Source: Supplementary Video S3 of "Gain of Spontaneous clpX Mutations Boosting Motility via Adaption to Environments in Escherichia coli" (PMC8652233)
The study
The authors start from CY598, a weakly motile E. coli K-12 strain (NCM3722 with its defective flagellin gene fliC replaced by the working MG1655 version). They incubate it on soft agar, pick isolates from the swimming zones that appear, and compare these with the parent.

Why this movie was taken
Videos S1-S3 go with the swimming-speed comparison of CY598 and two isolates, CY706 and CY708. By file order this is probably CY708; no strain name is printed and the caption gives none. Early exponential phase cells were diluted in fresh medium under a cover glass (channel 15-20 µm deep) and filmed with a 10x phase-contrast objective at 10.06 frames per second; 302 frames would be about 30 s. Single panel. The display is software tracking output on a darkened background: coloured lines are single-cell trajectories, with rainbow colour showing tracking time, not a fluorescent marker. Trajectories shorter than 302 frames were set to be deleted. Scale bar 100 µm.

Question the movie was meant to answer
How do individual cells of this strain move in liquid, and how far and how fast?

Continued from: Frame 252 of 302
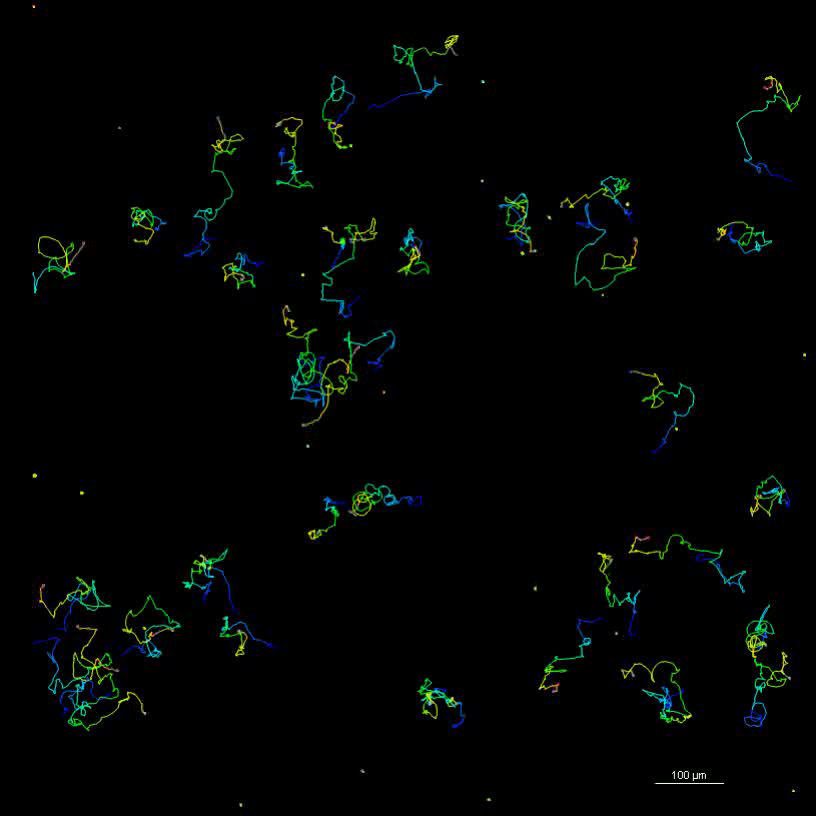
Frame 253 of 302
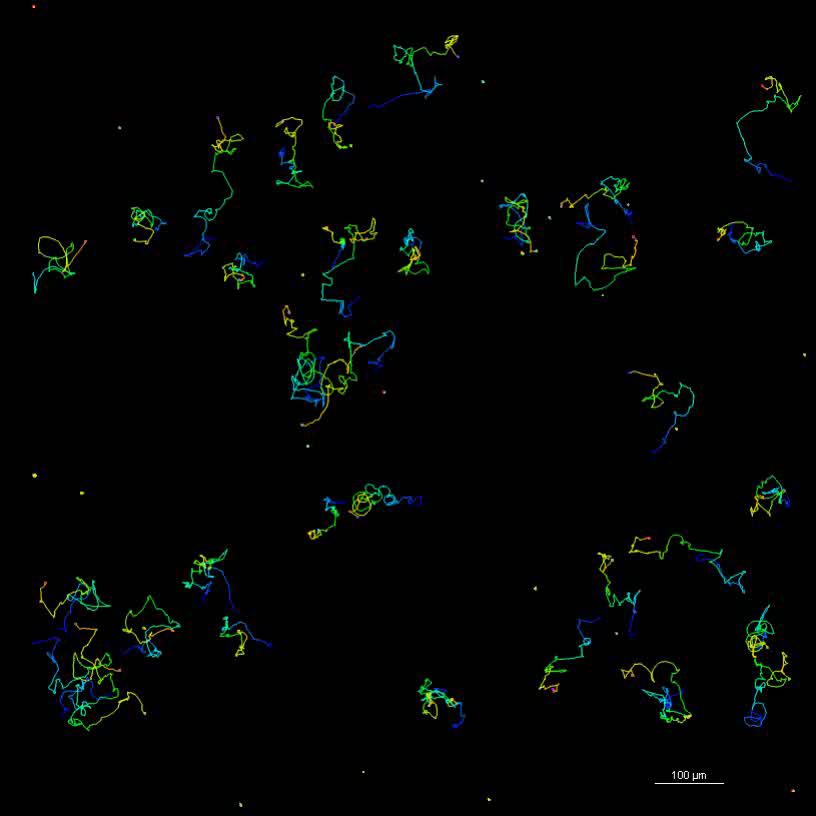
The swimmers' bundled flagella probably kept pushing through this 0.1 s step, with no visible change in the population's behaviour. The left-edge swimmer extended its nearly straight run by about 3-4 µm, and the top swimmer moved a similar distance away from its tight turning spot. A cell at 20-30 µm/s should cover 2-3 µm, so these steps fit continued thrust within tracking error. Their headings differ, as before.

The cell that had been circling near the centre shifted a few micrometres farther on the heading it took after its sharp turn, so thrust has returned. It is still at the edge of its loops, and one step cannot show whether it will leave the nearby glass or curve back. No motor switch or tumble can be identified from a single step this small. The fixed objects stayed in place, and the released early runner showed no clear new run.

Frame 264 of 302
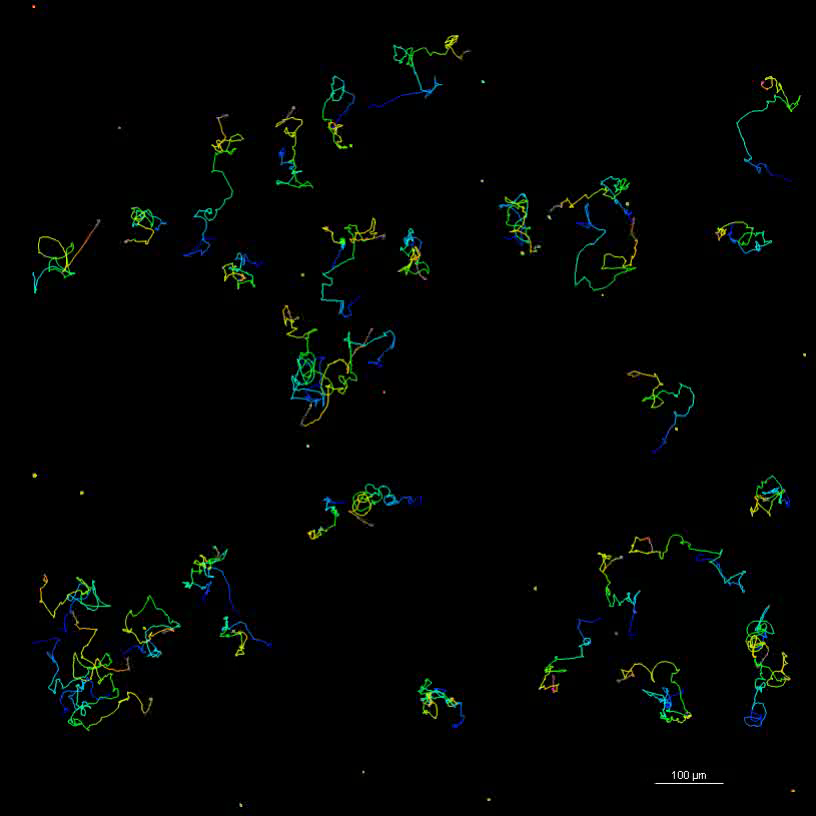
Near the centre, a cell's motor-driven thrust has now carried it out of its long-repeated circles. In about 1.1 s it left the loops on a nearly straight path at close to 28 µm/s, making roughly 25 µm net progress before slowing almost to a stop. This shows that it was leaving and not starting a slightly displaced circle. Because the straight path began with the stop and sharp turn a moment earlier, a tumble that tipped it off the glass is the likelier release; a gradual drift away from the surface is less so. Neither depth nor flagella are visible.

The left-edge swimmer continued almost straight for another 35 µm or so, near 30 µm/s, as expected of a maintained counterclockwise bundle. By contrast, a swimmer left of centre, at the foot of the overlapping tracks, turned back sharply early in the interval and then ran roughly 25 µm on its new heading. Full thrust returning so soon after a large turn fits brief clockwise switching and re-bundling, although a reversal without a tumble is possible. The fixed objects stayed put.

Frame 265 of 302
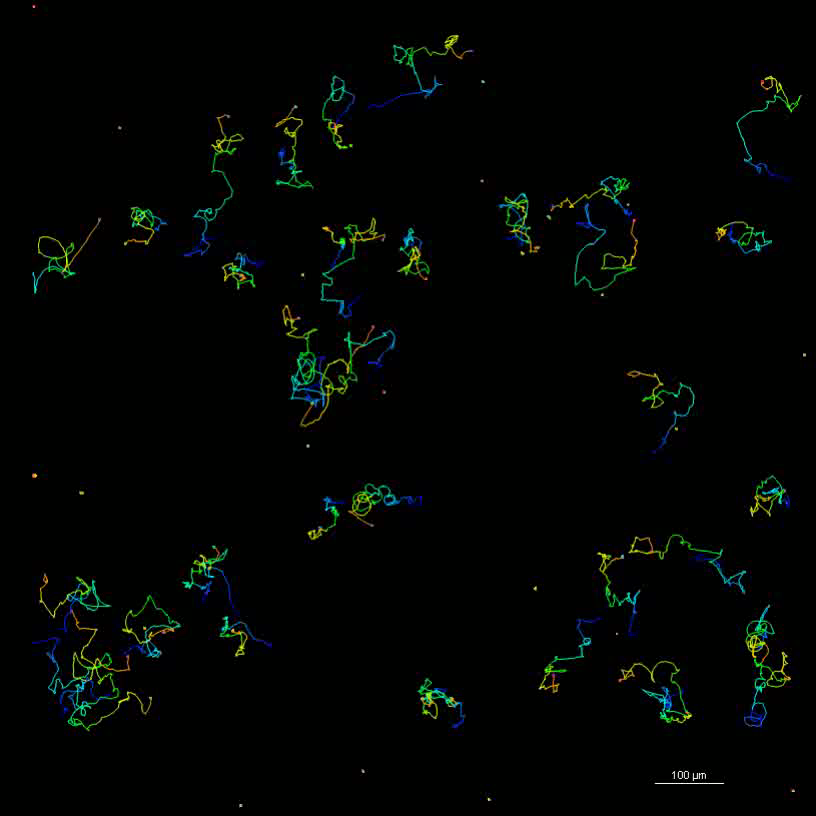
The swimmers' motors probably kept turning through this 0.1 s step, with no visible change in how the population moves. At 20-30 µm/s a cell should cover only 2-3 µm. The top swimmer, heading away from its tight turning spot, extended its path by roughly that much or slightly more, as expected of a bundle still in counterclockwise rotation. The left-edge swimmer advanced no more than a couple of micrometres, too little to tell a continuing run from the start of a slowdown.

The cell that left its circles near the centre showed no clear further advance and did not bend back toward them. It may have slowed briefly, but one step this close to tracking error cannot show a tumble or a return to the glass. The fixed objects stayed put, which adds little to the case for attachment over so short a time.

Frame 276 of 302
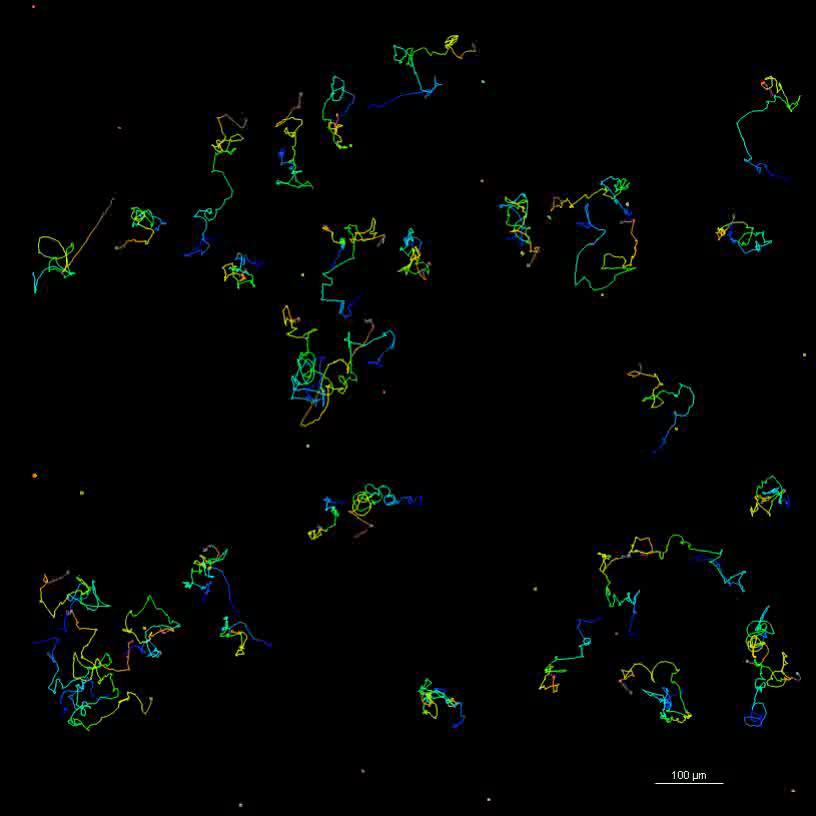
Clockwise switching and re-bundling probably explain the sharp turns in several swimmers here, while one bundle seems to drive an uninterrupted run. The cell that had left its circles near the centre paused, then turned sharply and ran roughly 25 µm obliquely backward, mostly in the second half of this 1.1 s. It bypassed the old loops, so whatever held it there, probably nearby glass, has not recaptured it. An abrupt turn at the end of a straight path fits a large-angle tumble, or a reversal.

The left-edge swimmer added 30 µm or more on an almost unchanged heading, so its small previous step was not the start of a slowdown. In the upper left, another cell ran about 25 µm before hooking onto a new course. Near the lower-left edge, a swimmer turned aside and covered roughly 30 µm. The fixed objects stayed put, and the released early runner still lingers.

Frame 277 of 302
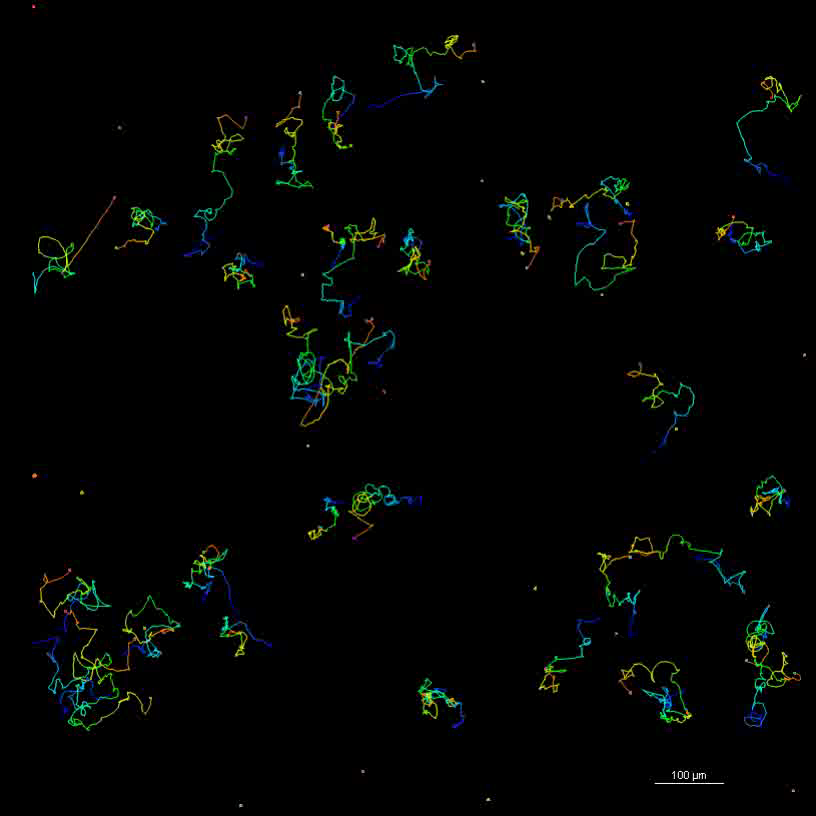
The swimmers' motors probably kept turning through this 0.1 s step, with no visible change in how the population moves. The left-edge swimmer and the upper-left cell that had just hooked onto a new course each advanced by only about 2 µm. The cell that left its circles near the centre moved a similar distance, apparently onward along its backward run. Steps of this size fit cells swimming at 20-30 µm/s, and the upper-left cell's shows no sign that its turn left it without thrust. They are also close to tracking error, so they cannot reveal a tumble, a motor switch or a real change in speed.

Several recent path segments changed shade along their whole length, which reflects the display and not new movement. The fixed objects stayed put, and the released early runner showed no clear new run.

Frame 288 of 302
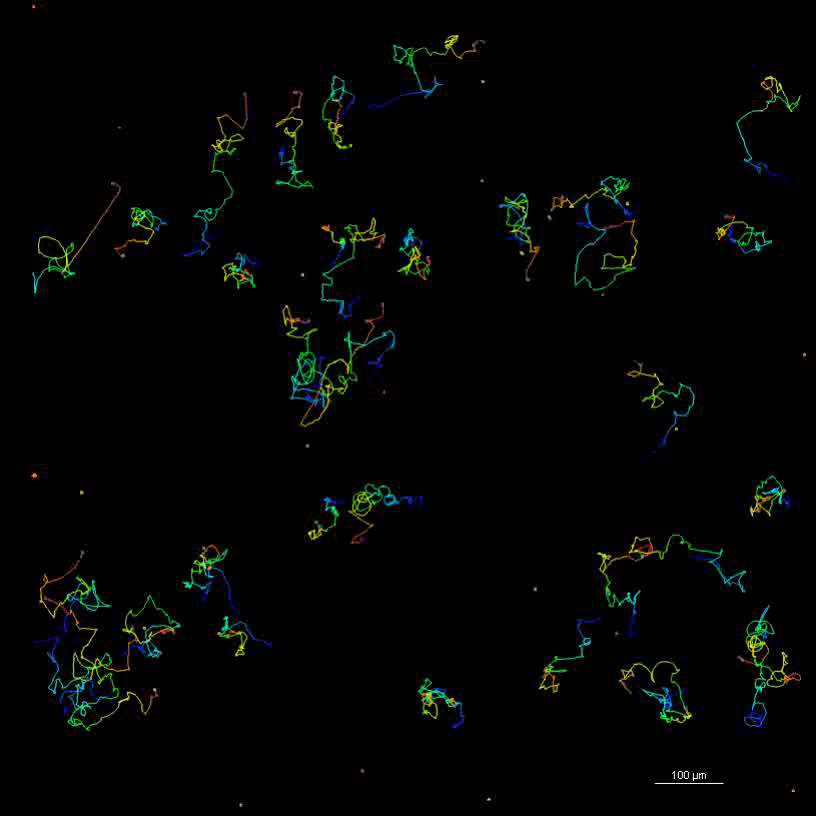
The left-edge swimmer's long straight run ended here in a bend, with its bundle apparently still pushing. After a nearly straight run of more than 100 µm, it advanced only another 15-20 µm and then swung round by about 120° in well under a second, keeping roughly 20-30 µm/s throughout. A smooth bend without a stop fits steering by nearby glass; a brief tumble with only some motors switching clockwise could also produce it.

The upper-left cell that had hooked earlier ran about 35 µm on its new course, at roughly 30 µm/s, so its turn was followed by full thrust, as re-bundling predicts. A lower-left swimmer made a similar run of about 30 µm, and one left of centre covered about 20-25 µm despite bending sharply partway. One cell's straight run thus ends while others continue, as expected if each cell turns independently and not in response to a shared signal.

The cell that had left its circles near the centre advanced little, then turned sideways late in the interval. Its backward run was therefore short, but it has not resumed circling. The fixed objects stayed put.

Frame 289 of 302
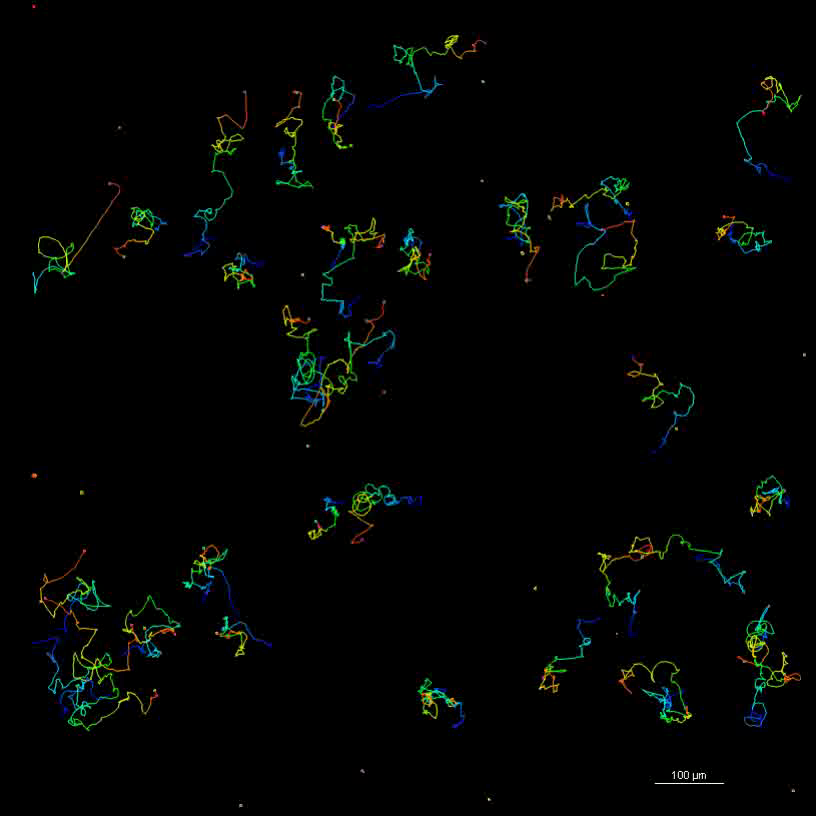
The swimmers' motors probably kept turning through this 0.1 s step, with no visible change in how the population moves. The upper-left cell, the lower-left swimmer and the one left of centre each extended their recent runs by roughly 2-4 µm on nearly unchanged headings. Given the tracking error, that fits bundles still pushing at 20-30 µm/s. A swimmer right of centre moved a few micrometres more clearly, continuing away from its small loop.

The left-edge swimmer moved about 4 µm farther round its bend and has not yet shown a new straight course. A step of that size means its bundle is probably still giving thrust, but it cannot separate a shallow reorientation from steering by the glass. The cell that had left its circles near the centre gained little ground. The fixed objects stayed put, as attached cells or particles would.

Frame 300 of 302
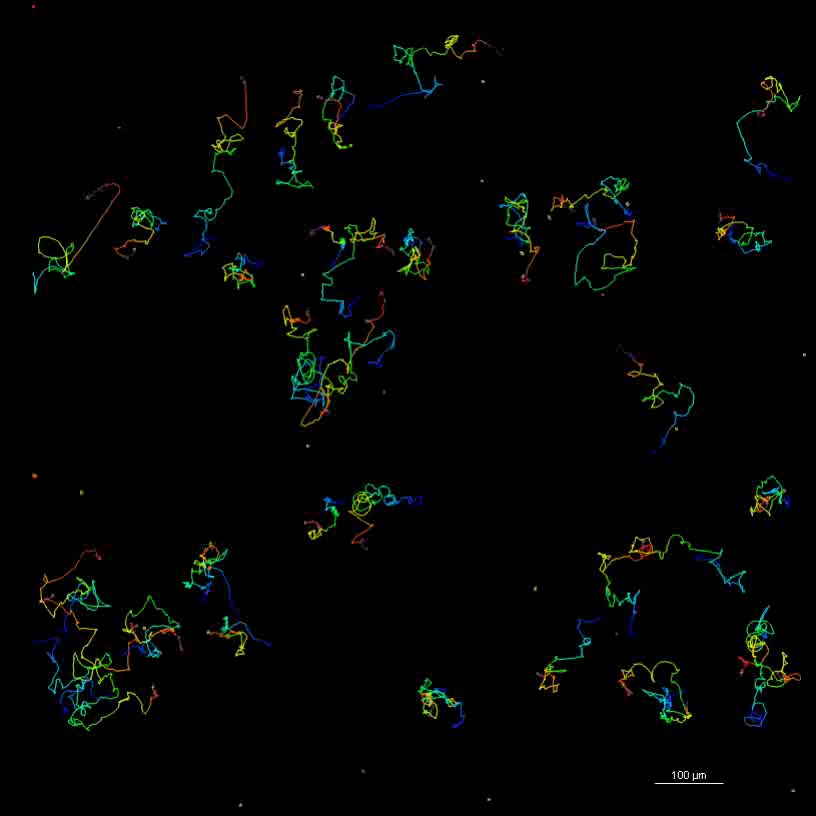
The left-edge swimmer has come out of its bend and runs straight again: it made roughly 35-40 µm back obliquely, about 160° from its former long run, at 30 µm/s or more. Because it rounded the bend without stopping, curved swimming near glass explains the turn at least as well as brief clockwise switching and re-bundling.

Near the lower-left edge, another swimmer turned sharply and covered about 20-25 µm. The top swimmer and one right of centre each advanced about 25 µm, and the upper-left cell about 22 µm in 1.1 s. The cell that had left its circles made only about 15 µm.

At almost 30 s, the farthest-spreading cells are only about 210-240 µm from their starts, and many others remain within about 50-80 µm. The swimmers' paths are roughly 200-700 µm long, an average near 15-17 µm/s once slow turns and pauses are counted, so reorientation and circling, more than loss of thrust, limit spread. The fixed objects remain probably attached. Whether this isolate swims faster than CY598 needs the parent's tracks.

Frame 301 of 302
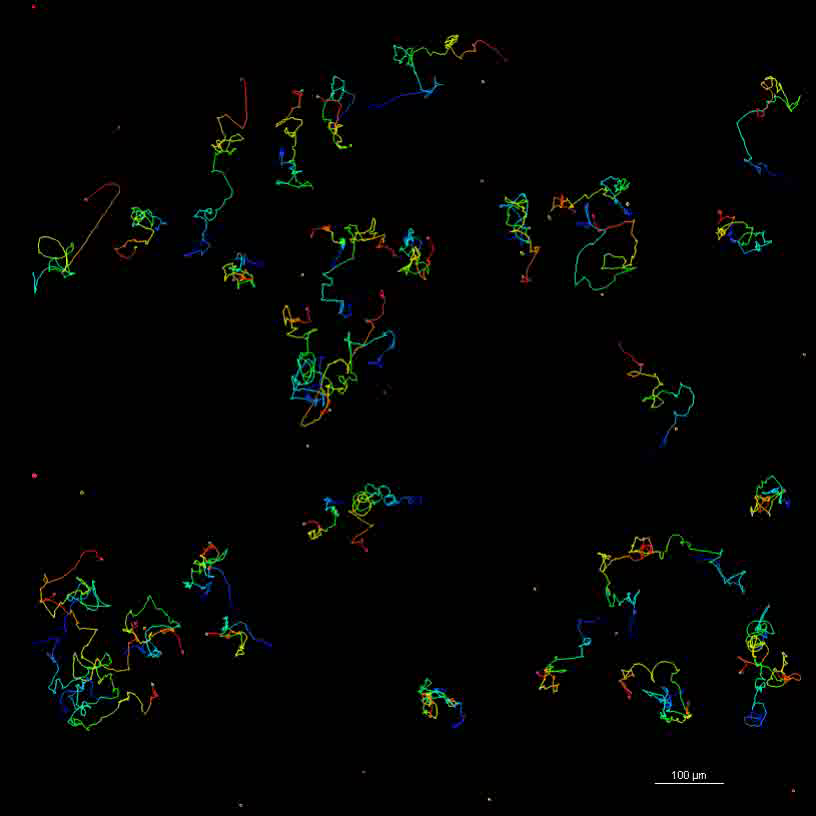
The swimmers' motors probably kept turning through this 0.1 s step, with no visible change in how the population moves. The top swimmer and the one near the lower-left edge that had recently turned each extended their paths by a few micrometres, roughly along their existing bends. Given the tracking error, this fits bundles still pushing at 20-30 µm/s. The left-edge swimmer gained at most a few micrometres at the end of its backward run, so this step cannot tell continued thrust from the start of another turn.

The latest path segments of many cells are redrawn more distinctly here, a display change that does not mean they all sped up. The cell that had left its circles near the centre moved little and has not visibly resumed circling. The fixed objects stayed put, so swimmers and probably attached cells or particles still coexist as the recording ends.

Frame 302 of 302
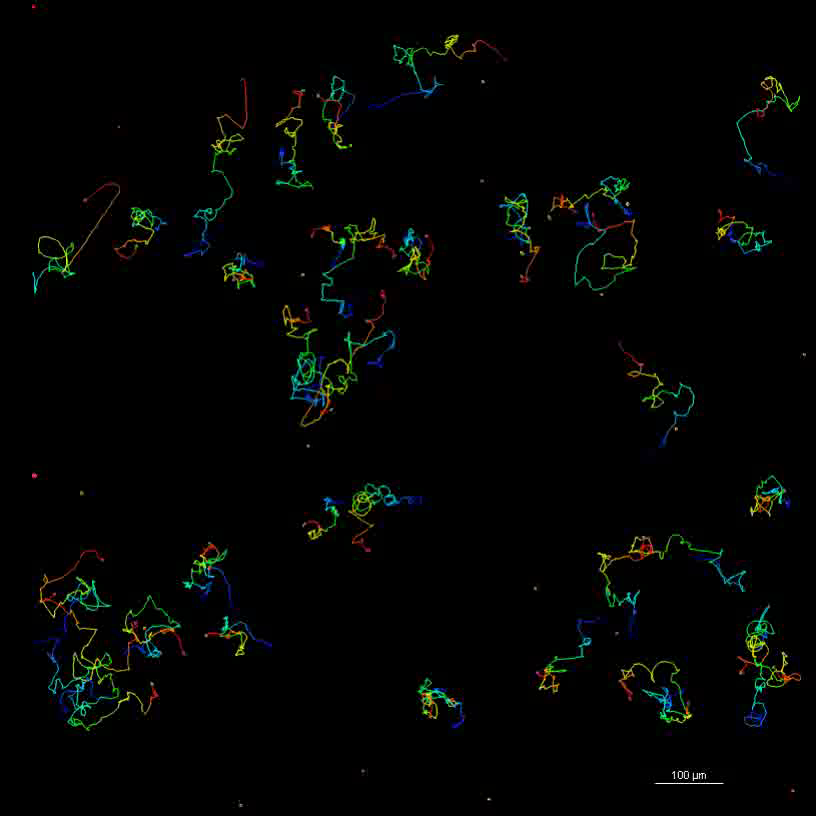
The swimmers' motors probably kept turning through this last 0.1 s step, with no visible change in how the population moves. The cell that had left its circles near the centre may have gained a micrometre or two, and the left-edge swimmer about as little. Both are within tracking error, so neither shows thrust or a motor switch. A faint mark left of centre disappeared, but it is too weak to count as a cell detaching. The other fixed objects stayed put.

Over 30 s, this isolate's tracked swimmers have shown sustained flagellar propulsion, with runs near 20-30 µm/s, frequent reorientation and occasional circling that is probably glass-induced. What changed genetically, such as flagellar gene expression or motor number, cannot be read from tracks. If the length filter worked, cells that swam out of view are missing, so typical spread may be underestimated.

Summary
*E. coli* swims by spinning bundled flagella. In other work, counterclockwise rotation drives a run, and a clockwise switch loosens the bundle and reorients the cell. In this movie, over half of about 60 tracked objects were clearly moving by 1.2 s, with the fastest making net progress near 25-30 µm/s in unrelated directions. By 5 s many had turned, and runs and turns then alternated to the end. From the first few seconds onward, several cells at times traced smooth loops about 15-40 µm across, probably beside glass; one near the centre left its loops at about 25 s, after a brief stop and a sharp turn. One left-edge cell stayed nearly fixed at first, began swimming at about 6.5 s, and made a run of over 100 µm from about 24 to 28 s before bending back without stopping. About two dozen objects barely moved, probably because they were attached. Thrust showed no general decline over 30 s, but turning and circling kept net spread far below path length. Flagella, rotation sense and depth were not visible.

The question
The movie answers it largely for this strain. Swimmers make runs broken by sharp turns, sometimes with circling (frames 52, 128, 252 and 302). Clear runs reach about 20-30 µm/s, occasionally a little more (frames 13, 90 and 277). Averaged over the whole 30 s, including pauses and slow turns, moving cells covered roughly 200-700 µm, or about 15-17 µm/s. By frame 302, the farthest swimmers had spread about 210-240 µm net, while many others stayed within 50-80 µm. The length filter may have removed cells that left view. The tracks cannot confirm the strain's name. In the same study's first video, probably the parent by file order, only 1 of 41 tracked spots travelled more than 20 µm, whereas most spots in the second video swam as they do here. If that order is right, this isolate clearly outswims CY598.

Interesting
1. Some cells switch between rest and swimming. The left-edge cell started late; an early runner halted for many seconds, then resumed at about 20 s. Reversible attachment is likelier than motors stopping (moderately sure, though tracks could have swapped cells). Labelled filaments, or a non-stick coating, would separate these.

2. Circling cells change sense and can leave the glass. The central cell looped counterclockwise, clockwise, then counterclockwise again as displayed, and a lower-right cell also reversed. *E. coli* circles one way at a given solid wall (PMC4438609), so crossing between the two glass faces is a plausible guess. The stop and sharp turn before the central cell left favour a tumble, the main escape route in other work (PMC12442700). Three-dimensional tracking could test the first, and a smooth-swimming *cheY* mutant, expected to escape less often, the second.

3. Cells with similar run speeds spread very differently. Compare the long upper-left and top tracks with compact tangles in frame 302. Different CheY-P levels could set different turning rates, but 30 s may be too short to exclude chance, and glass contributes (low confidence). Longer tracking away from surfaces, comparing turning within and between cells, would test this; a CheY-P reporter could test the cause.

